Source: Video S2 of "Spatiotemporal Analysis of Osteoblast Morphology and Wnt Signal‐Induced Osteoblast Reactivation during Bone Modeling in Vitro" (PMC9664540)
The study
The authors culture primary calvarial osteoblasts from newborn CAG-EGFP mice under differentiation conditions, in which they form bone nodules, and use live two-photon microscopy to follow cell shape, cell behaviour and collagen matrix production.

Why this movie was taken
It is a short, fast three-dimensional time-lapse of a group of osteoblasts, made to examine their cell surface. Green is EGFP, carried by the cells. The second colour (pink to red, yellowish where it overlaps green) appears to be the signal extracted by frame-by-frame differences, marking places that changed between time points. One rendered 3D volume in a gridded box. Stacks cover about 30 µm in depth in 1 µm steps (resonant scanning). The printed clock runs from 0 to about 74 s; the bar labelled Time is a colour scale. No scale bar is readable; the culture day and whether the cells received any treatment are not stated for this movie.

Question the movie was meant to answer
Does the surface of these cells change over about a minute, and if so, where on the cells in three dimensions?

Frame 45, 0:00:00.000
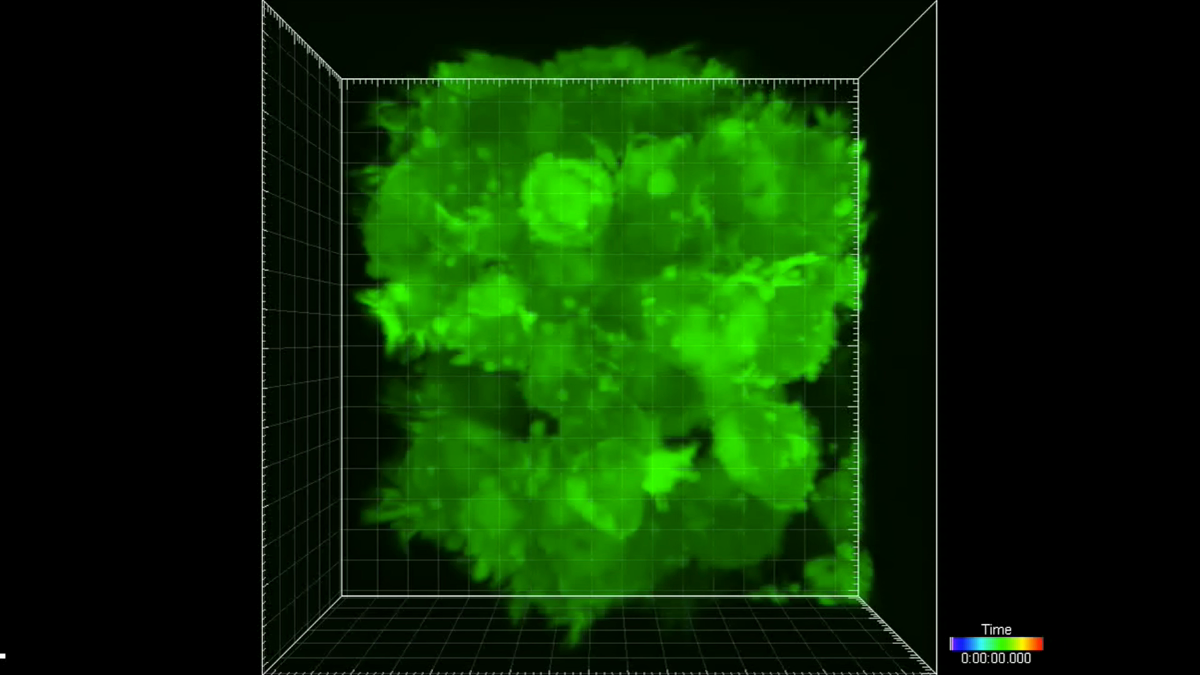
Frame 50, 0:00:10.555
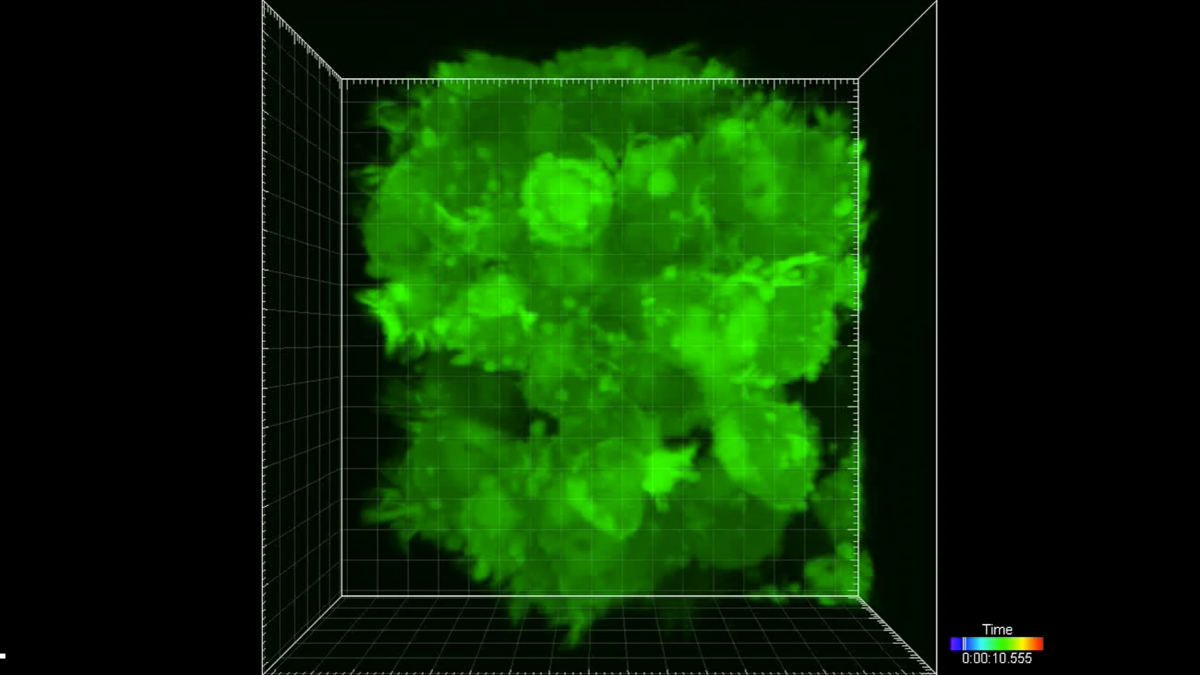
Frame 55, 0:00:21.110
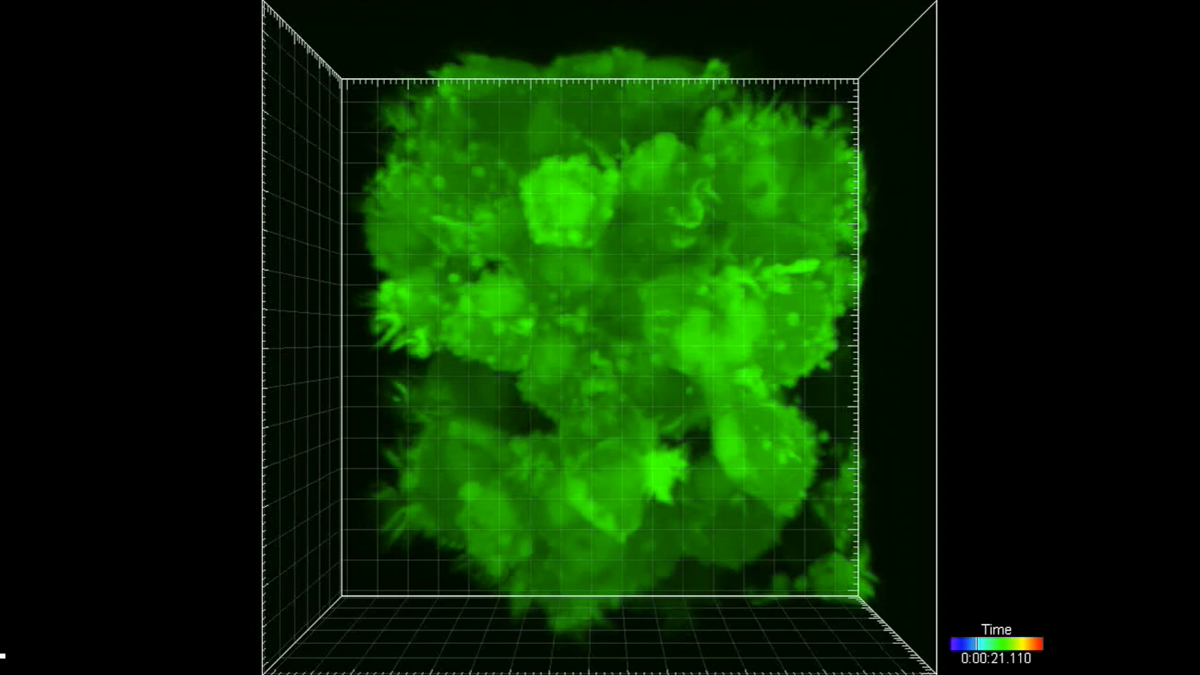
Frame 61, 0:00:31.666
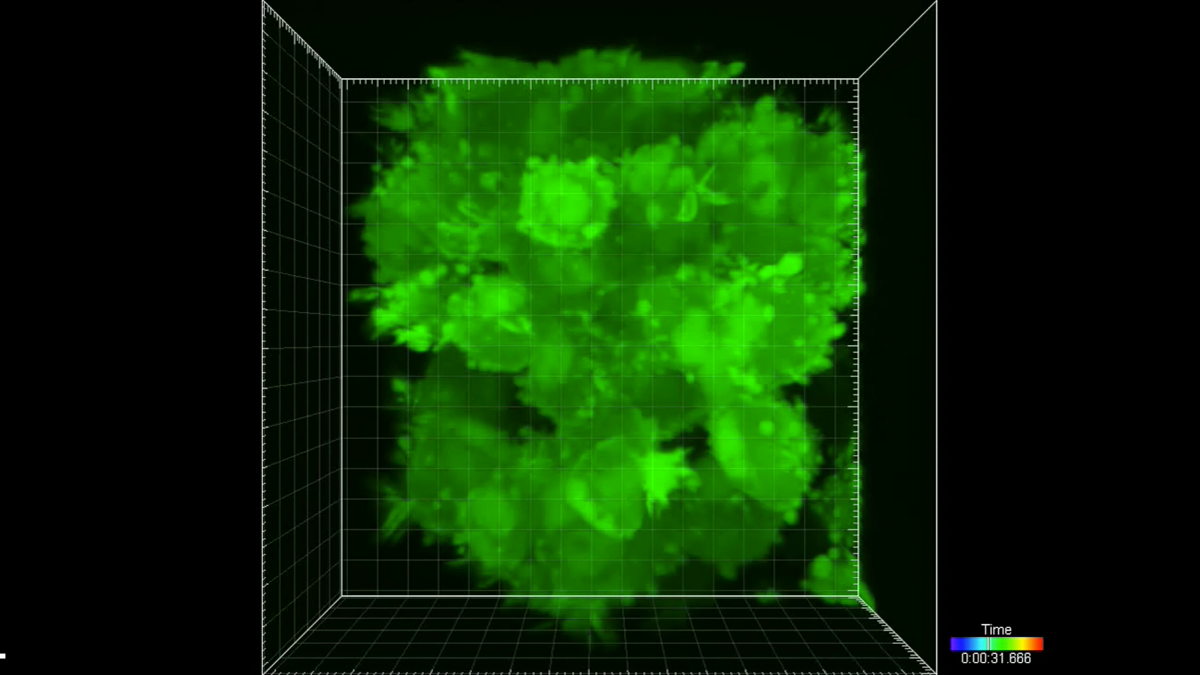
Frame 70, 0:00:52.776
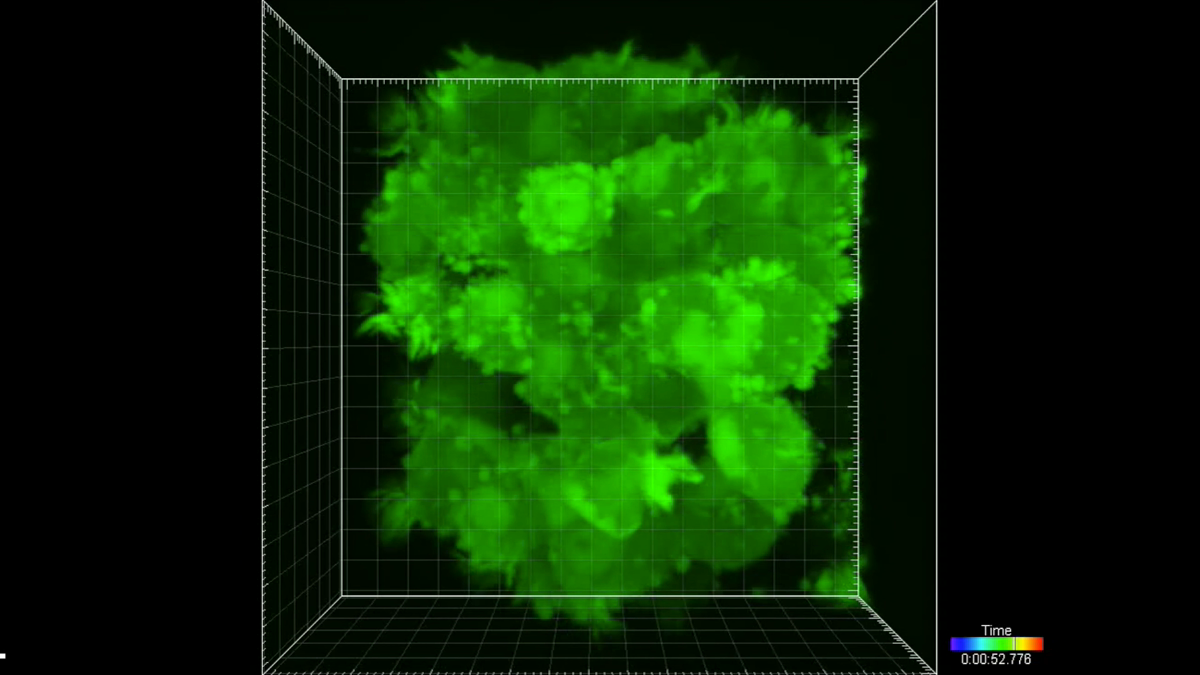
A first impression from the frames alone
Most knobs appear in only one volume, so they rise and fall faster than a classical bleb. In the frames, the large knob beside the rounded cell fills with EGFP in the first volume and is gone in the second. The large domes on the bright cell likewise come and go within one or two volumes. At about 10.6 s per volume, a knob seen in only one lasts less than about 21 s. In other cells, blebs expand over about 10-30 s and take one to two minutes to retract. These knobs are therefore either unusually fast blebs (inference: rapid cortex re-formation, or little detachment) or another kind of protrusion, such as swollen ruffle crests.

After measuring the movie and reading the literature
Bone-cell surface knobs last under half a minute
About three quarters of the strong round knobs counted on one group of bone-forming cells show in only one 3D snapshot, so they last roughly 20-25 seconds or less at half height; the paper already plots short bleb lifetimes (mean about 27 s), although knobs here turn over faster than in its faster-sampled companion movie.

What could not be tested comes first: only cytoplasmic EGFP was imaged, as a rendered movie, so nothing here separates fast cortex re-formation from limited membrane detachment, and the true time between volumes cannot be read from raw data.

The reader's observation holds for strong round knobs in this one field. Of 137, 108 (79%) rise above half height in a single volume. The magenta signal, which proves to be the absolute difference between neighbouring volumes, gives an independent check: 105 of the 137 are bright in both neighbouring differences, against 23% by chance. The large knob beside the rounded cell and the largest dome on the bright cell both behave this way; a second named dome is ambiguous. Drift is small and cell bodies stay put.

Several counts narrow the claim. All strong peaks together give 177 of 266 (67%), looser detection gives 32-46%, and elongated folds are mostly not single-volume (37-44%). The fraction also depends on the number of volumes analysed. The last green frame repeats an earlier volume, so there are seven volumes, not eight.

Are these unusual blebs? A general account gives 10-30 s of growth and 1-2 min of retraction. In the companion single-plane movie, bright knobs rise in seconds and fall over tens of seconds, with a median half-height width of 21.5 s among the 80 of 290 peaks that could be measured fully. The source paper already plots this: mean about 27 s, range about 16-45 s. Short duration is therefore a reported property of these cells' blebs. The round shape and the fast-rise, slower-fall trace make ordinary blebs more likely than swollen ruffle crests, without excluding the latter.

One discrepancy remains. At about the same interval and with five samples each, 193 of 241 round peaks (80%) are single here, against 87 of 389 (22%) in the companion movie. A longer real interval is conceivable: 31 planes at the companion movie's 0.518 s would take 16 s, while the clock and Fig 4A imply about 10.85 s. But even thinned to 18 s the companion movie reaches only 76%, against 91% here with equal samples. So a timing error alone does not explain it; a difference between fields, or between a rendered volume and a single plane, is as likely. Appendix S1, read in full, does not help.

Verdict: real observation, ordinary blebs, short lifetime already in the source paper. The mismatch between the two movies is a minor open point that raw data would settle.

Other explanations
(1) Round knobs are crests of ruffles or folds: about 12%. Against: round peaks are more transient than elongated ones, and nearest-neighbour distances show only a weak lag-1 excess (13% within 6 px, against 8-11% at later lags), so sliding is not the main process. For: real curved folds lie among the knobs, and no marker separates the two.
(2) Rendering, noise or drift artefact: about 5%. Against: two channels agree (105/137), drift is small, cell bodies are stable.
WHY S2 TURNS OVER FASTER THAN S1 is a separate question, and is not decidable here:
(3) Volume interval longer than the clock implies, about 20% as the main cause. For: S1 took 0.518 s per averaged plane (Fig 3C), so 31 planes at that rate would need about 16 s. Against: clock and Fig 4A imply about 10.85 s; and with four samples each, S1 at 16 s gives 443/629 (70%) and at 18 s 353/466 (76%), still below S2's 322/354 (91%), so this alone does not close the gap.
(4) A real difference between fields or cultures, about 40%.
(5) Measurement difference between rendered 3D volumes and a single plane, about 40%; edge and inner knobs in S2 agree, which argues only partly against it.

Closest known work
Nearest: PMC9664540 (source, opened). Same cells and phenomenon, short bleb duration already plotted from single-plane imaging; it does not report persistence in the 3D movie. PMC4632591 (opened): general account of 10-30 s expansion and 1-2 min retraction; similar growth time, longer retraction. PMC7817837, PMC3989058 and PMC10778383 opened: bleb cycle and cortex reassembly, no matching lifetime in the passages read. The osteoblast P2X7 blebbing paper cited by the source was not found and not read. Left as new: only the faster turnover in this one 3D movie than in S1, with cause unknown.

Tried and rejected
Frame 82 as an eighth volume: it repeats volume 5. First reading that S1 thinned to 14-18 s matches S2: confounded by fewer time points; with equal counts it stays below. A wide 5 px search radius: chance matches 24-36%, so replaced by 3 px and a site-swapped null. Mean-subtracted autocorrelation: biased by few time points. Sideways sliding: weak excess only. Physical knob size: no readable scale, not claimed.

